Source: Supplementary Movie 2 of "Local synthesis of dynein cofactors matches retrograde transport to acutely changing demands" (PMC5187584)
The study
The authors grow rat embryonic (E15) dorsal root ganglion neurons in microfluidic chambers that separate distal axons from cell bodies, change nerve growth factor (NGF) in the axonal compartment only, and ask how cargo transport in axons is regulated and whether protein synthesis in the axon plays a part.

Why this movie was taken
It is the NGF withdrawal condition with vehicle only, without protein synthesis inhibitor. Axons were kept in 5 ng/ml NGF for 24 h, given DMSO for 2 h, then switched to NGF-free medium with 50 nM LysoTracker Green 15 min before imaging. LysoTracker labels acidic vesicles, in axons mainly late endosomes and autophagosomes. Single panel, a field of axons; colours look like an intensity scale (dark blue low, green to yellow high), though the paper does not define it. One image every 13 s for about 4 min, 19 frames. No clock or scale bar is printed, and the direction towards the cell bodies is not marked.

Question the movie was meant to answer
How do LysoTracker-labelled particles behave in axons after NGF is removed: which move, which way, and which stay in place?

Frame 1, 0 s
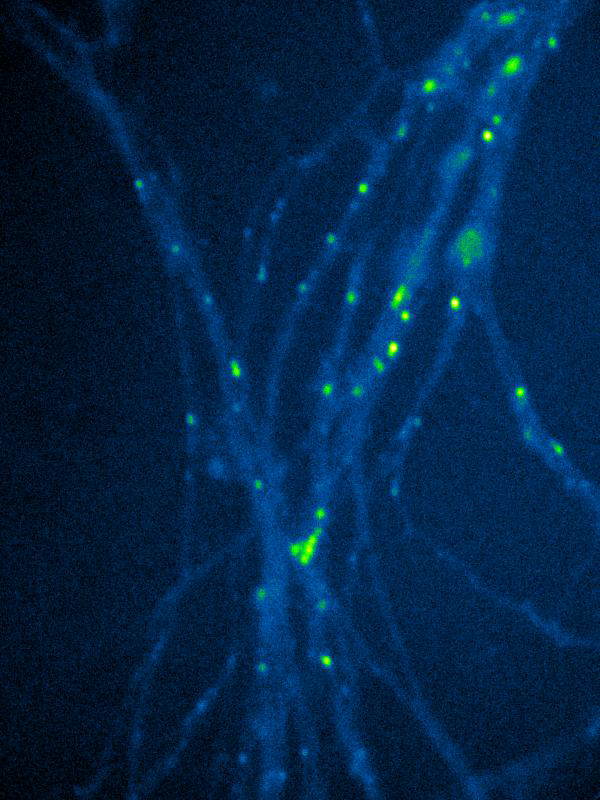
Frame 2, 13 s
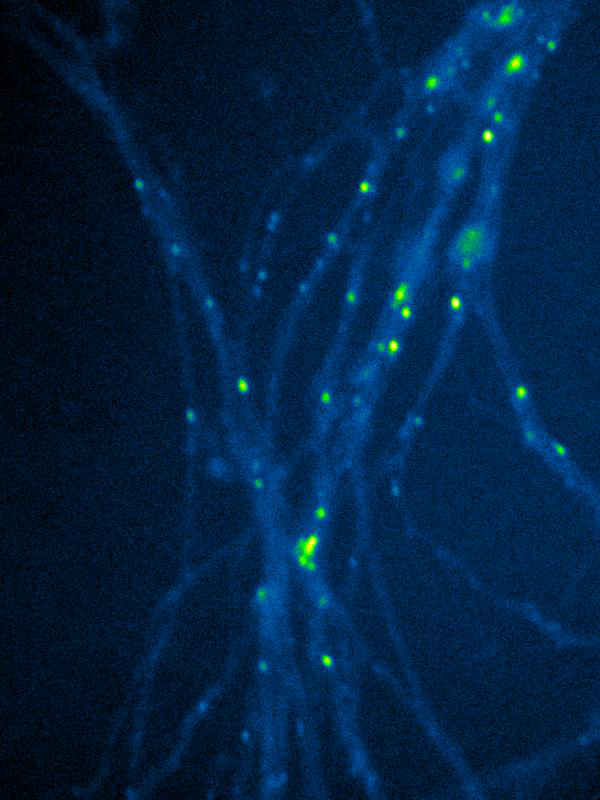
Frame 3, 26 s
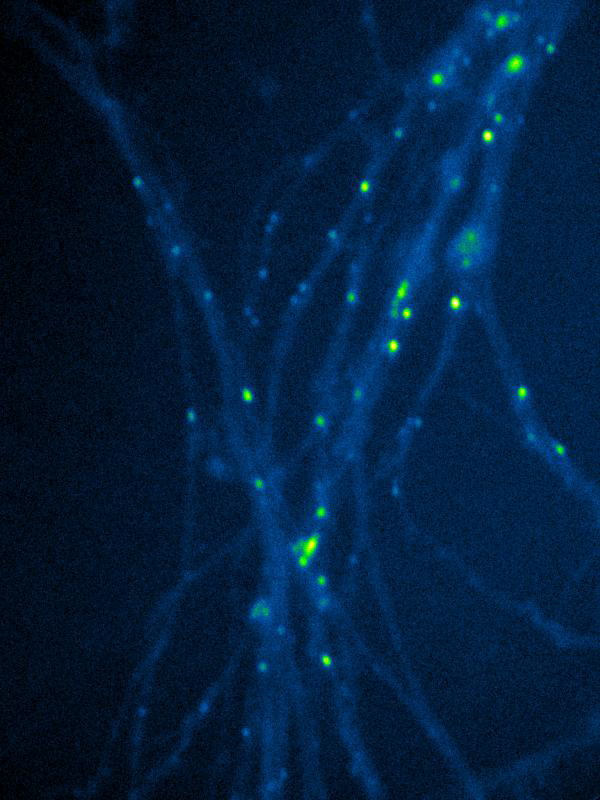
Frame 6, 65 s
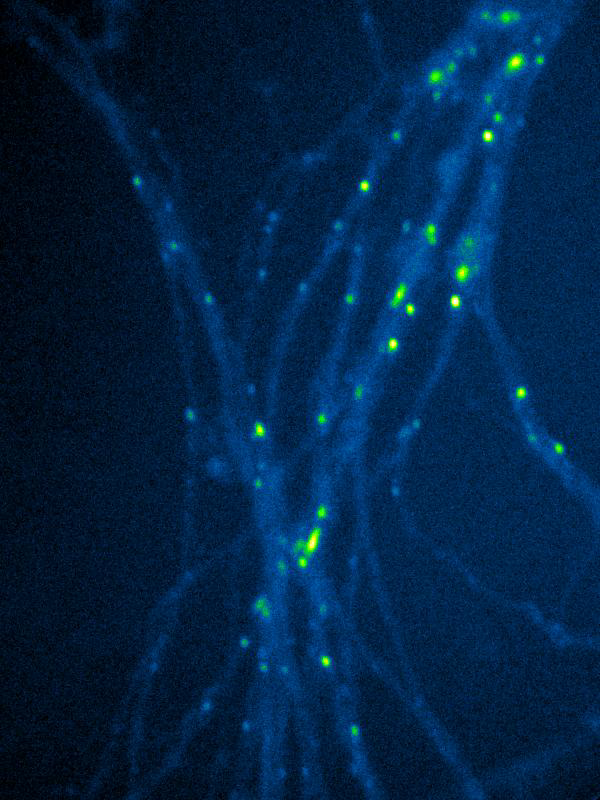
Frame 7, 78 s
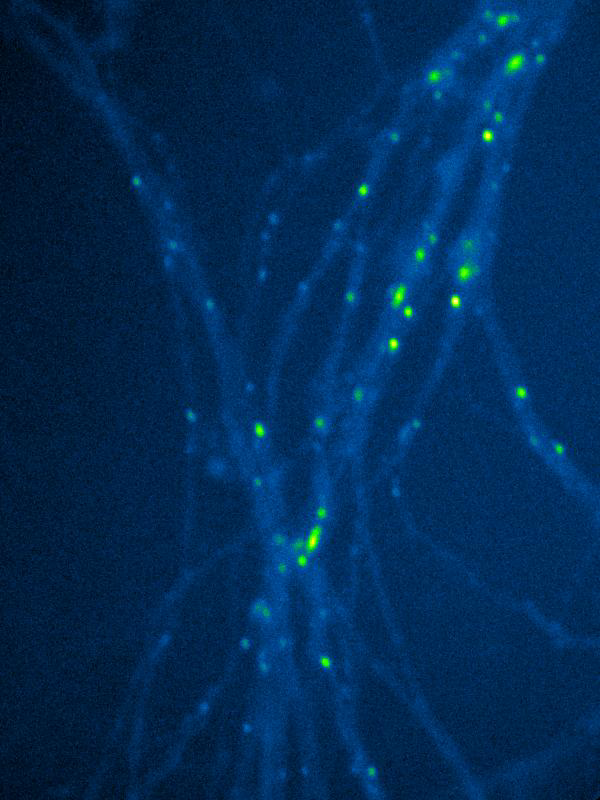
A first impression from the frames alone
Two acidic organelles seem to shuttle between the same two sites, meeting midway; one then takes up the place the other left. Seen: a broad signal in the upstream swelling (0-26 s) becomes more compact, and a bright carrier lies just beyond it by 39 s. This carrier steps toward the crossing. A dim organelle appears just upstream of the parked group at 52 s, and the two form a doublet at 65 s. They separate at 78 s, and the brighter one reaches the parked group by 91 s. The dimmer one waits near the meeting place until about 156 s. By 169 s an organelle sits in the swelling close to where the first carrier had been at 26 s, and it then creeps farther on. Notes 3, 5 and 9 treat these as separate events and do not trace the carrier back to the swelling. Inference: swelling and parked group may be depots that exchange endolysosomes, and the meeting may be a contact that allows material transfer or reverses motors. Brightness favours passing each other over rebounding, but 13 s sampling cannot decide. Net directional counts would miss such local shuttling.

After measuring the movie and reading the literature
Two acidic organelles pass in opposite directions
In one bundle of nerve fibres, two acidic organelles moving in opposite directions seem to pass at a spot where one of them waits for over a minute, and since neither is seen to turn back, this single event looks like ordinary two-way traffic and not an exchange between two depots.

Three things cannot be tested here: whether the two organelles share an axon, whether they touched, and why one waited. Everything below concerns one pair in one movie.

The movement is largely as described, but it is two one-way trips, not shuttling; 0 of 2 organelles return. A bright acidic organelle (A) is faint and broad in the upstream swelling at 0-26 s, compact below it at 39 s, and at the parked group by 91 s. A dimmer one (B), first seen just above that group at 52 s, reaches the mid-route site by 65 s, waits until about 143 s, and is probably the organelle seen at the swelling from 169 s, which then moves past it.

They most likely pass between 65 and 78 s. At 65 s the brighter one is 10 px upstream; at 78 s the brighter one is downstream and the dimmer one has not moved. A rebound would need them to swap brightness. Whether material passed between them is less clear. Peak brightness is steady, but B's integrated signal falls 25% just after the pass while A's rises 15%. B recovers without further contact, and stationary spots of comparable brightness fluctuate by up to similar amounts, so I read this as noise, not as proof against transfer.

B keeps 4-5 px to one side of A's path from 52 to 156 s, and also lies off the axon ridge measured without A. This suggests neighbouring lanes. Against it, both share one line in the swelling. A faint static spot sits beside the meeting place before and after, though before the pass it only slightly exceeds control sites. A makes its shortest step there. Slowing beside stationary organelles is described in the review I opened, and late endosomes pause for minutes on mitochondria. That B was held by a crowded site is my inference; a pause caused by the meeting remains possible.

The depot idea rests on one spatial coincidence. B's departure from the group is not seen, the group's signal is unsteady, and A's link out of the swelling is weak, its signal more than doubling in one interval.

Figs 1 and 4 already show opposing, pausing particles, and Fig. 7 plots the same classes. Two of five other movies show two-way movement along a fascicle. None showed an exchange, but both automatic tests miss the known pair, so rarity is unmeasured. What remains new is only this one description.

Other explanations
Estimates overlap; they are not exclusive.
Transfer of material, ~5%. For: opposite brightness changes above, and fitted volumes moving the same way (A 14.2k to 18.8k, B 7.2k to 4.7k by f8, before gain correction). Against: peak brightness hardly changes (A 114, 114, 102, 114 at f4-7; B 65, 60, 65, 57 at f5-8); B returns to 6.2k by f11 without further contact; of 14 stationary spots with comparable peak brightness, median two-frame changes were 1.04-1.24-fold and 90th percentiles 1.14-1.76-fold. A transfer below about a quarter cannot be excluded; LysoTracker reports acidity only.
Rebound with both reversing, ~5%: needs the two to swap brightness in 13 s.
Encounter-induced pause in one axon, ~25%, compatible with two-way traffic. For: timing, shared line in the swelling. Against: B off A's path; static spot already present.
Exchange depots, ~4%. For: A joins the group; B first seen 21 px above it. Against: B's exit not seen; group signal too unsteady (48k, 35k, 48k, 40k, 48k at f4-f8), the f4-f5 drop being compatible with an exit but undone by f6; B moves on past the swelling.
Linking error, ~20-25% that at least one long link joins different organelles. Weakest is A f3-f4: aperture signal jumps 4.7k to 11.2k, width 4.0 to 3.3 px, with no global defocus in a stationary reference; B at the same place later is sharp.
Drift or duplicated frames: excluded.

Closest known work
Nearest opened, apart from the source: PMC6823667 (review, passages): stationary cargo impedes moving cargo; cargos bypass crowding by switching tracks or reversing; cites Che et al. 2016, 'Cargos slow down when crossing stationary organelles', and Sood et al. 2018. Same: slowing or parking near a static organelle. Differs: no two-carrier event in the passages read. Che et al. (PMC4695265) could not be opened; title and citation only.
PMC5187584 (source, opened): same cargo and condition; opposing and pausing tracks; this pair not discussed.
PMC6333918 (opened at passages): Rab7a late endosomes pause on mitochondria, contacts over 2 min. Same: long pause at a site. Differs: Xenopus retinal axons; mitochondria not labelled here.
PMC7478246 (opened at passages): LAMP1 vesicles move both ways in axons, with static foci often brighter. Differs: hippocampal neurons, faster imaging.
PMC10662051 (abstract only): motor-driven vesicles run, pause and reverse without regulators.
Left as new: only the description of this one pair.

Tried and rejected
Tracker with order-swap test in six movies: breaks A/B at the long jumps, misses the positive control. Second test with longer links: recovers A (four overlapping runs f4-f10) but not B, which never moves far in two successive intervals; so its counts are candidates only. Group integrated intensity: too noisy, and the box cut the group. Doublet photometry at f6: 26.0k jointly versus about 17-18k for A plus B apart, but with a larger aperture that includes the static spot and axon; not interpretable. An earlier claim that transfer was excluded to 10-15% was withdrawn: it held for peak brightness only. Absolute speed: no scale bar, live objective not stated. Cell-body direction: 11 mobile tracks down and 7 up; 18 and 3 overlapping short runs, not independent; not used.

